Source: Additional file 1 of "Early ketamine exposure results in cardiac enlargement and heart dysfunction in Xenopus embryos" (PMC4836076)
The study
The authors expose Xenopus laevis embryos to the anesthetic ketamine from stage 8 (before gastrulation) to stage 21 (neural tube closed), then examine body form, heart form, heart function and the expression of heart genes at later stages.

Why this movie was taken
It is the control recording for the heart function measurements; a companion movie shows a ketamine-treated embryo. This is a live control embryo at stage 46, when the paper considers the heart mature. Embryos were raised in dilute saline at 21 °C and anesthetized with tricaine mesylate for 1 min before recording on a stereo microscope. The heart region is filmed at 60× magnification. It is a single colour view; no fluorescent marker or stain is described for it. From such recordings the authors measured ventricle length at diastole and systole to calculate ventricular shortening fraction; beats were counted over 1 min. No clock or scale bar is visible in the two frames supplied, and the frame interval is not stated.

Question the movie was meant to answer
How does the heart of a control embryo move at this stage, in rhythm and in extent?

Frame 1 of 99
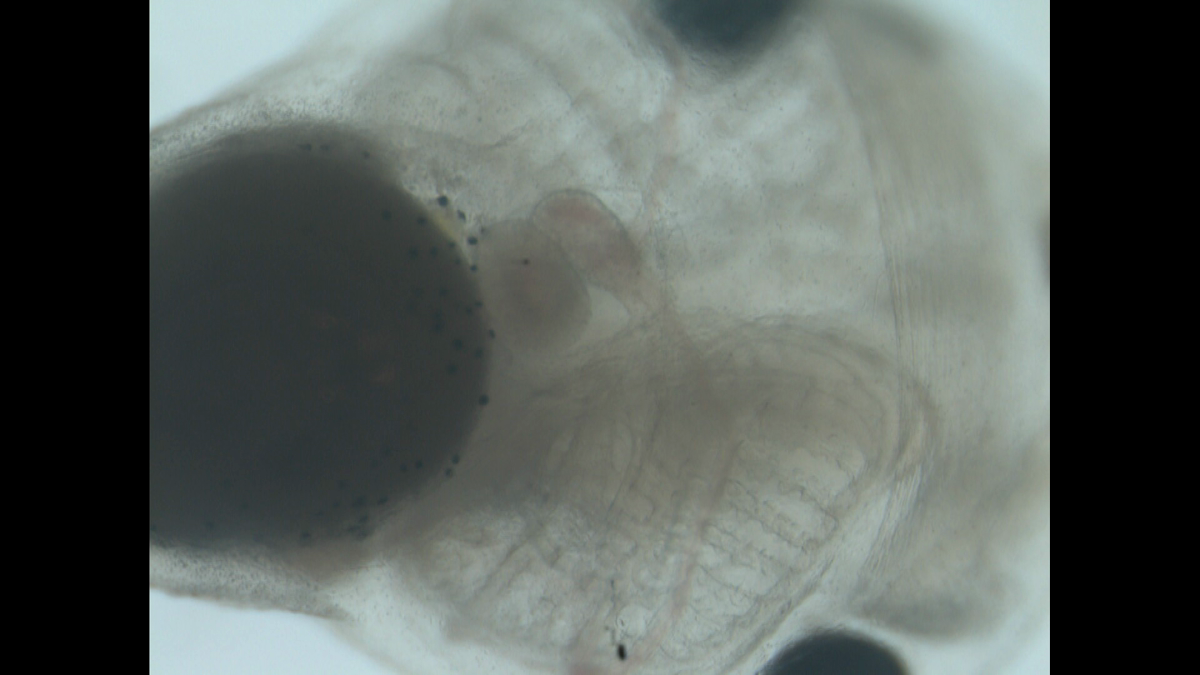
The tadpole's heart lies in the ventral midline, in a pericardial cavity between the dark gut mass and the pharynx with its branchial baskets, whose gill-filter folds show through the transparent skin. The rounded chamber against the gut is most likely the single ventricle, and the curved tube leaving toward the head is the outflow tract. The two atria and sinus venosus lie dorsally and are not clearly resolved.

In amphibian hearts generally, pacemaker cells of the sinus venosus start each beat. Excitation crosses the atria, slows in the atrioventricular canal, then spreads through a spongy ventricle that both conducts and contracts (PMC3439475). Calcium release shortens the cardiomyocytes and drives blood through the outflow tract into the aortic arches.

This unexposed embryo sets the baseline of rhythm and shortening against which early ketamine exposure, spanning heart-field specification, can be judged. Tricaine is thought to act by blocking voltage-gated sodium channels (PMC8996001), so even this control may beat somewhat below its natural rate, although at usual doses it has little effect on contractility in embryonic zebrafish hearts (PMC4121177).

Now the outflow tract is rounded out and holds clearly tinted blood, probably coloured by haemoglobin, while the ventricle is mostly grey-brown. Blood in the tract rather than the ventricle fits late ejection, but a single frame cannot fix the phase of the beat.

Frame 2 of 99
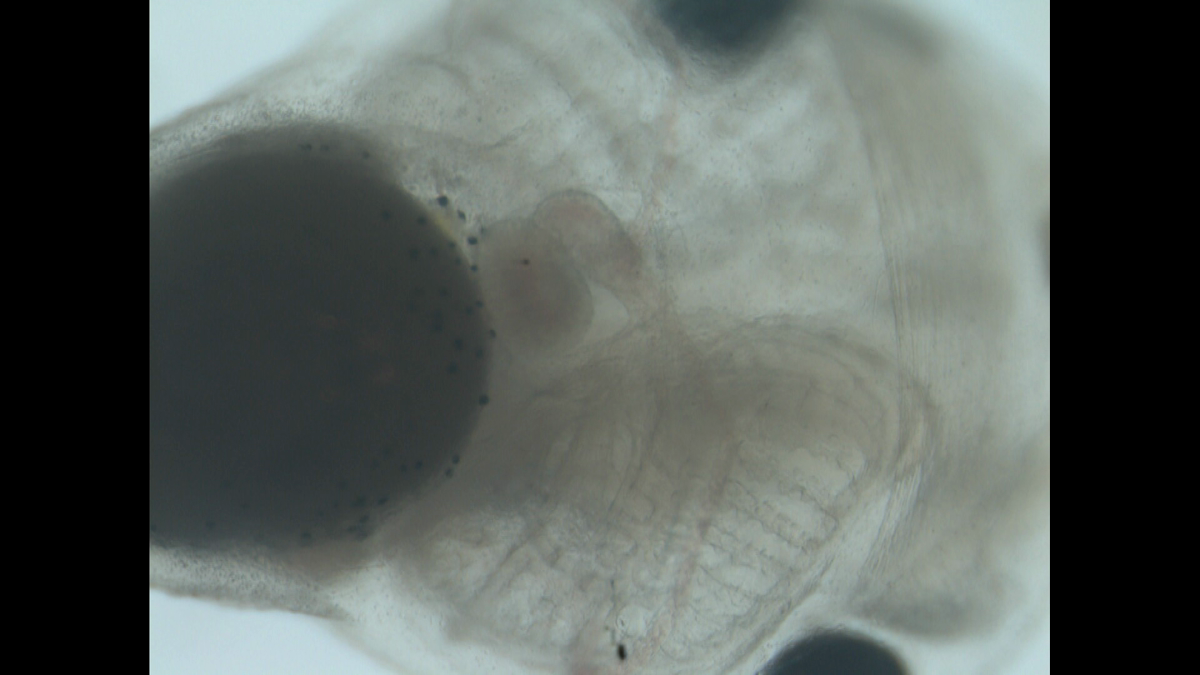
The ventricle is beginning to relax and refill while the outflow tract still holds most of its blood. The ventricle's free edge moves outward into the pericardial space and its core reddens a little. The tinted column in the tract is paler, with a wider clear margin inside the outer wall of its bend, yet that wall has not moved. Ejection is therefore ending, and the tract has not yet emptied.

Amphibian outflow tracts have their own cardiac muscle, with valves set in that muscular part (PMC9604109), and in frogs the tract is generally described as contracting after the ventricle. A tract that stays distended while the ventricle widens fits such a delay. Valves or cushions between them may be stopping blood from falling back, though none is resolved. Some runoff toward the aortic arches could explain the paling.

The ventricle is widening but has probably not reached its full diastolic length, and the rhythm cannot yet be judged.

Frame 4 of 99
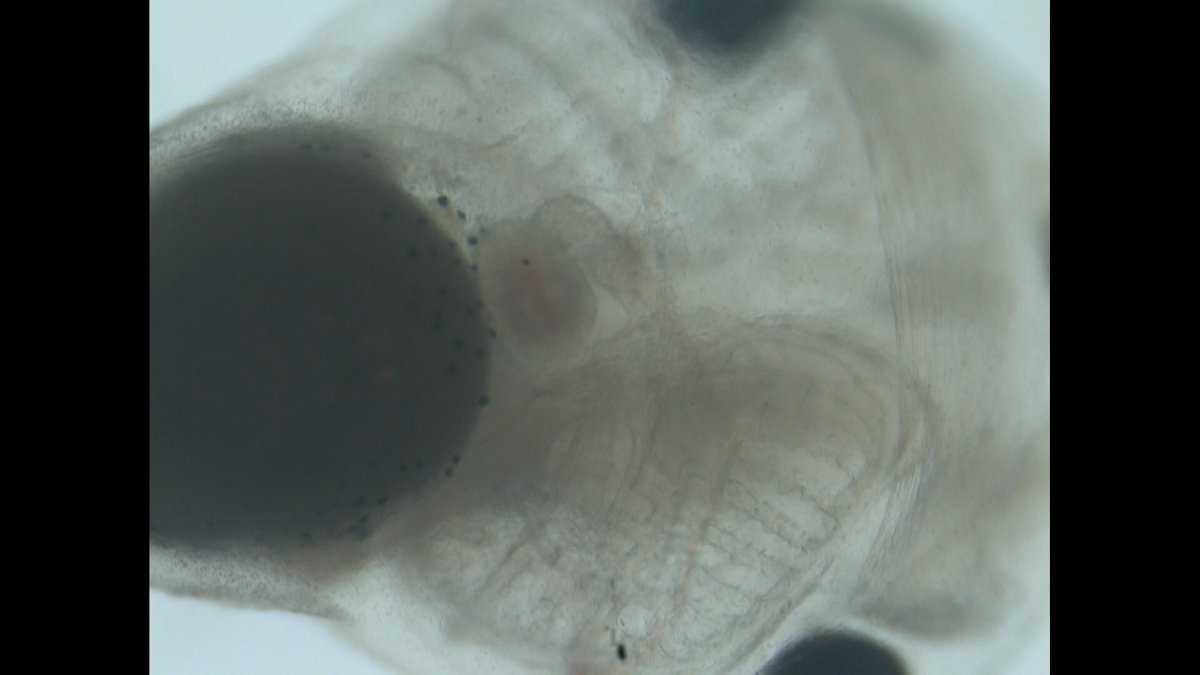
The outflow tract empties toward the aortic arches while the ventricle fills. The tract's outer wall, still before, sinks inward within one frame interval and flattens at the bend. Its tinted blood fades from the part nearest the ventricle and lingers at the head-side end, by the arches. This order, from ventricle toward head, strengthens the case for a late contraction of the tract's own muscle, although elastic recoil could contribute.

As the tract collapses, the ventricle widens and reddens diffusely, out to its apex and free rim, as if blood from the atria spreads among the trabeculae. One frame later it has widened no further, but the redness has gathered into the core inside a paler rim. Late atrial blood entering a central lumen could do this. So could the first tightening of the trabecular wall, squeezing blood inward before the outline shrinks.

Outflow cushions or valves probably limit return flow, but the frames do not resolve them. The ventricle is at or very near its diastolic length, with no shortening yet to measure.

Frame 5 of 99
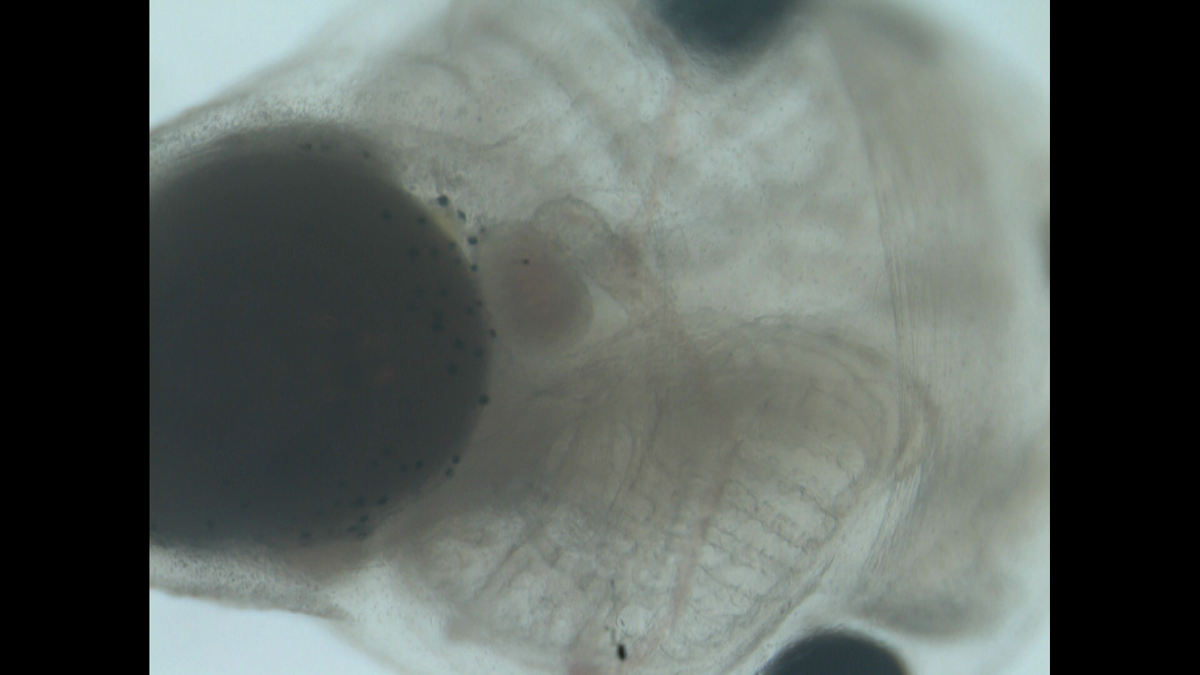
The ventricle has passed its fullest point and is contracting. Its wall beside the outflow tract draws back clearly, reopening more than half of the pericardial space that filling had taken. The concentrated red core becomes paler and more even at the same time. Frame 4 therefore lies close to the diastolic length needed for the shortening measurement.

The outflow tract remains sunken and mostly pale, with only a hint of tint at its bend, so the ventricle narrows before new ejection is visible there. The first part of contraction may press blood out of the spaces between trabeculae and toward the ventricle's base, or make the chamber rounder in a direction this view hides. Some blood could already be entering a deeper, unseen part of the tract.

The tract's head-side end and the tissue just beyond it still hold blood. Farther along, the branchial vessels show no change that stands out from their ordinary fluctuation, so the pulse cannot be followed into the gill circulation.

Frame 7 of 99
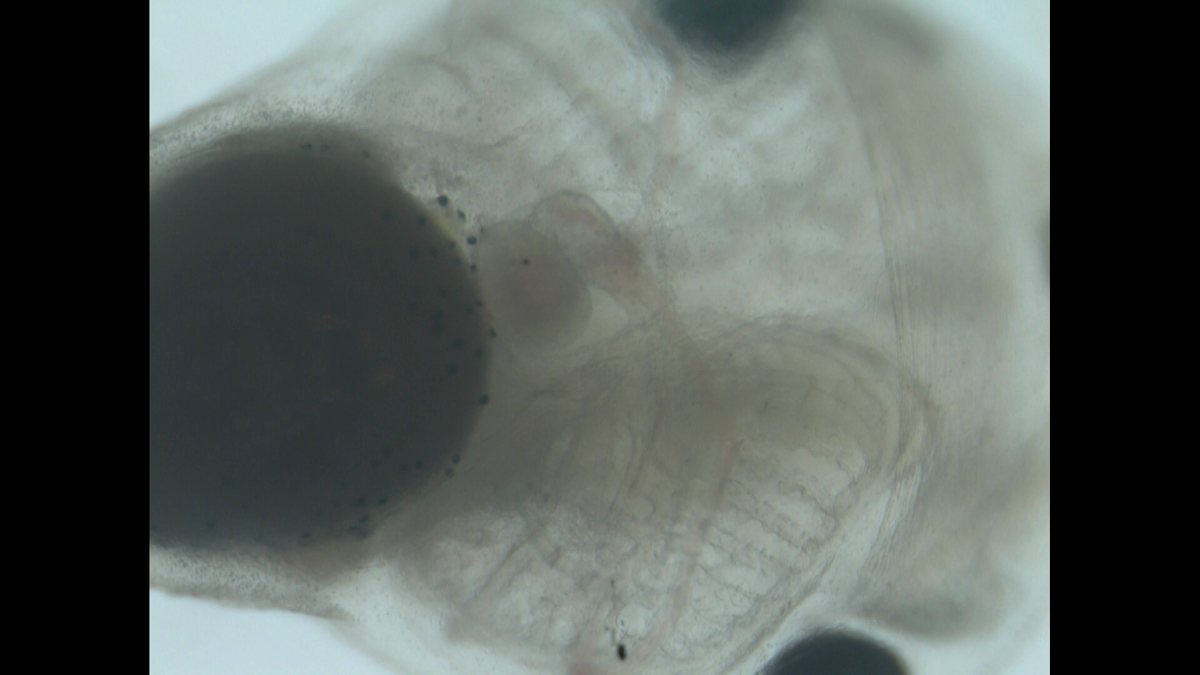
The ventricle is now ejecting into the outflow tract, which follows from the narrowing seen one frame interval after its fullest point. Tinted blood increases first at the tract's head-side end and then fills more of the bend, while the outer wall that had sunk inward rounds out again. At the same time the ventricle's red core fades. Opposite changes in the two chambers point to blood transfer, rather than a flicker in colour.

The early reddening at the head-side end is unexpected for simple filling from the ventricle upward. Blood may reach that end through a deeper part of the tract, or a little may slip back from the arches as the tract's muscle relaxes; direction is not visible.

The tract is probably stretching passively under ventricular pressure, before its own muscle contracts. A pale layer still separates the blood from the outer wall, probably cushion tissue and matrix that narrow the channel.

The ventricle's outline draws in only slightly here, because most of its visible inward movement came just before, between frames 4 and 5. The shortening thus leads the visible filling of the tract.

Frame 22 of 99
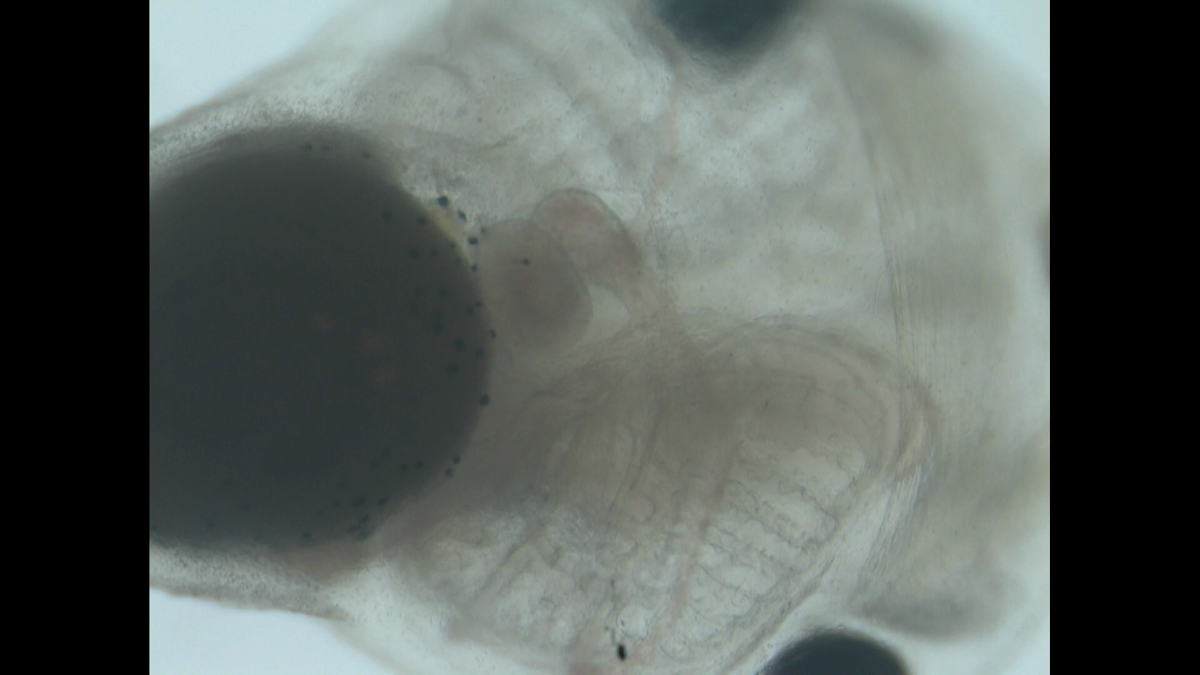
The heart keeps the same coordinated beat, and its tract now appears more fully filled by the ventricle than at frame 7. Tinted blood occupies the whole bend of the outflow tract and its wall bulges outward, while the ventricle is paler beside a wide pericardial space. This is a later point in systole, so the difference is one of phase and does not show a stronger heart.

The chambers continue to alternate: the tract empties toward its head-side end as the ventricle reddens, then refills as the ventricle pales. This recurrence supports orderly conduction, with the outflow muscle probably contracting after the ventricle. The tract fills over two to three frames but collapses mostly within one, which fits active squeezing better than slow runoff.

The pattern returns after about seven frames, but without the frame interval this gives no heart rate. In each beat the ventricle widens abruptly and narrows mostly before the tract fills. Its visible outline still shortens only modestly; trabecular emptying or the viewing angle could hide part of the contraction.

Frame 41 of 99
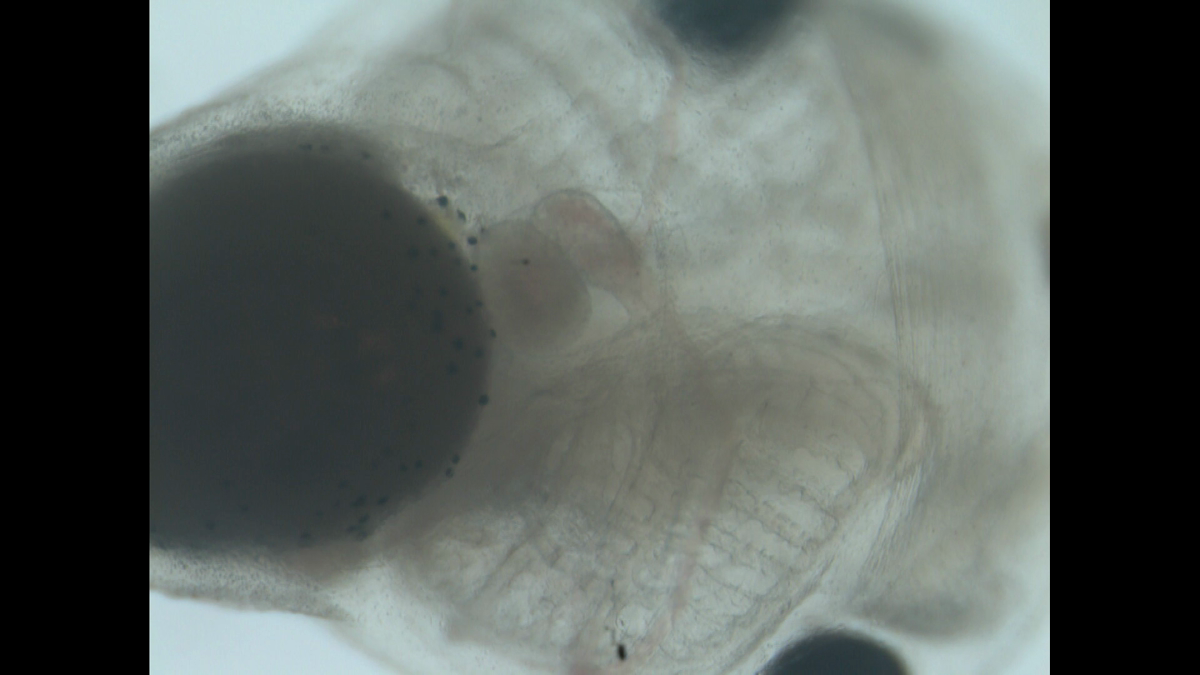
The heart keeps its rhythm and reach over these beats. The outflow tract again fills to the same rounded bend as at frame 22, and the ventricle is again pale and drawn in beside it. The tract's fullness recurs six or seven frames apart, with no visible dropped beat or progressive dilation. Repeated recovery of both chambers suggests that calcium is being released and cleared effectively in each beat, and tricaine is not visibly weakening the heart over this stretch.

The ventricle begins to widen and redden while the tract is still full. The tract's collapse then comes mostly within one frame interval, with blood lingering at the head-side end. Refilling of the bend takes about two frames, so the fill-empty asymmetry is moderate. Brisk emptying still favours contraction of the tract's own muscle, though recoil may help.

The ventricle's free edge still moves little compared with the tract's wall. Part of its stroke may come from trabecular squeezing, or from shortening along directions this view hides.

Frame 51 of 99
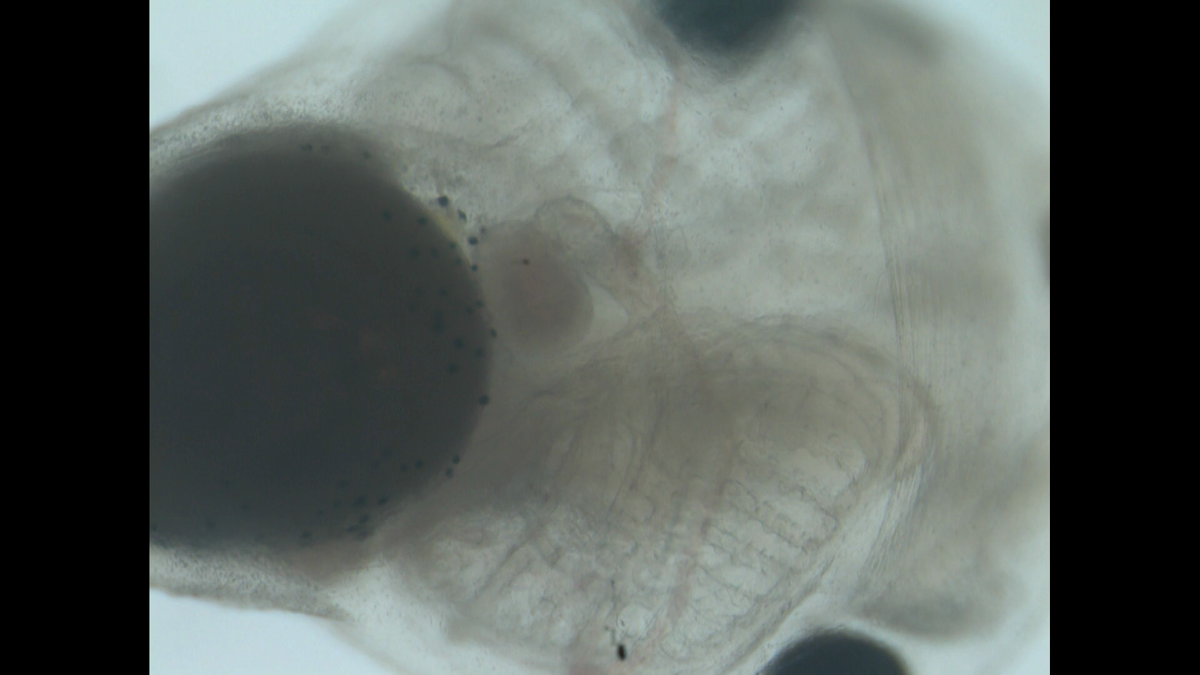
The ventricle is just past its fullest and already drawing in, while the outflow tract has emptied toward the aortic arches. The ventricle is broader and more tinted than in systole at frame 41, whereas the tract's bend has sunk inward and blood remains mainly at its head-side end. This is a change of phase within the same rhythm of six or seven frames.

The order within the beat is clear here. The tract fills quickly and holds its blood while the ventricle begins to redden and widen; only then does the tract collapse. The lag fits delayed contraction of the tract's own muscle. The tissue just beyond the tract's head-side end, where the arches begin, looks redder afterward. This fits forward delivery, but the direction of flow is not visible.

The ventricle's red core, sharpest at frame 50 when the chamber is widest, fades to a more even tint as the free edge draws in about halfway. Contraction has therefore probably begun, although the tract is still empty. The free edge moves only modestly between phases.

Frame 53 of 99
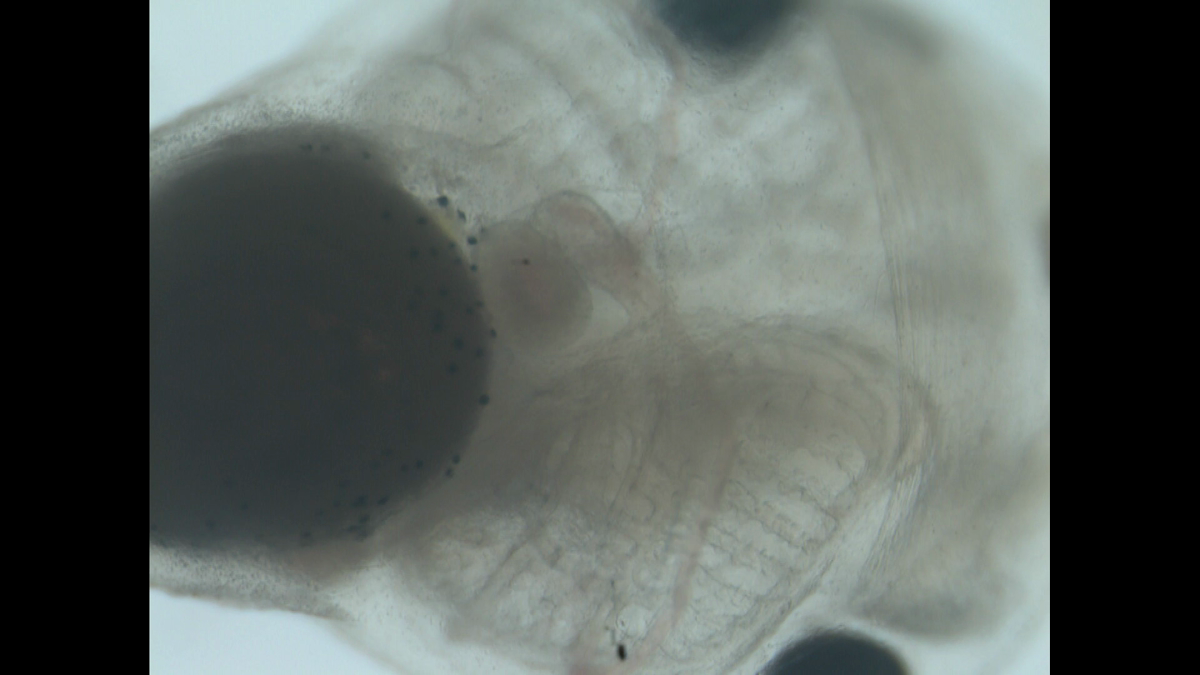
The ventricle moves further into ejection and recharges the outflow tract. Its red core turns paler and more even, and by the end a tinted column runs through the tract's bend to the head-side end. This supports the frame 51 reading that contraction had begun.

The whole animal shifts for a single frame in this interval, so the tract's apparent rise in that frame is not heart movement. Allowing for the shift, the bend stays sunken and pale for that frame; then its wall and its tinted blood rise together. The head-side end reddens first, before the bend does. A little blood slipping back from the arches into a relaxing tract could contribute, as could ventricular blood passing along a deeper channel, since direction cannot be tracked between frames. A pale layer still lines the outer bend, consistent with the cushion tissue suggested earlier.

The ventricle's free edge has barely moved, because it had already drawn in. Ejection is visible here mainly as paling. This is probably mid systole, short of a settled systolic length.

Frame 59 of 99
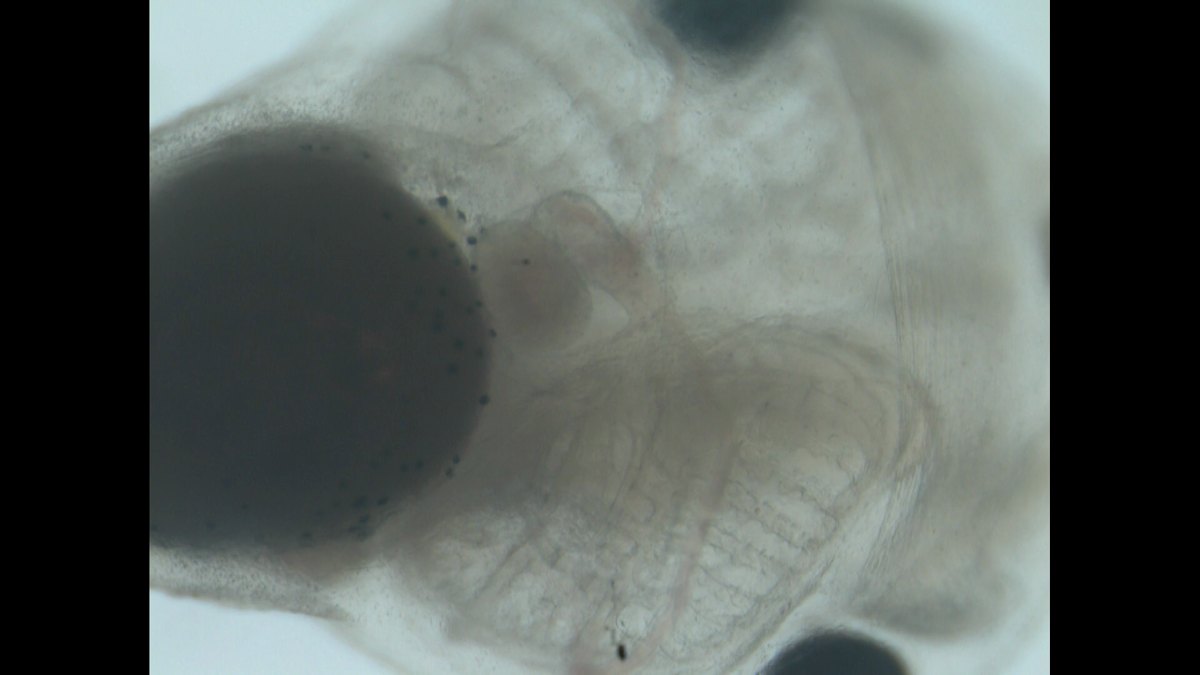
The heart completes one full beat and returns to ventricular ejection. The outflow tract swells with tinted blood, holds it for about one frame interval, then collapses and pales as the ventricle reddens and widens. The ventricle's core is reddest one frame after that collapse, then evens out and pales as its edge draws in and the tract begins to refill. The order again fits outflow muscle contracting late, while the ventricle is already relaxing and filling.

The tract is about as full as at frame 53, so this beat takes close to six frames. With so few views per beat, the true extremes of ventricular length can fall between frames, and a shortening fraction would best be averaged over several beats.

As refilling begins, blood reddens at the tract's head-side end before the bend fills. This repeats the frame 53 pattern and keeps a small backflow into the relaxing tract possible, though ventricular blood passing along a deeper, hidden channel could look the same. In lunged amphibians a spiral fold does divide the outflow tract into two channels (PMC9604109), but it cannot be seen here.

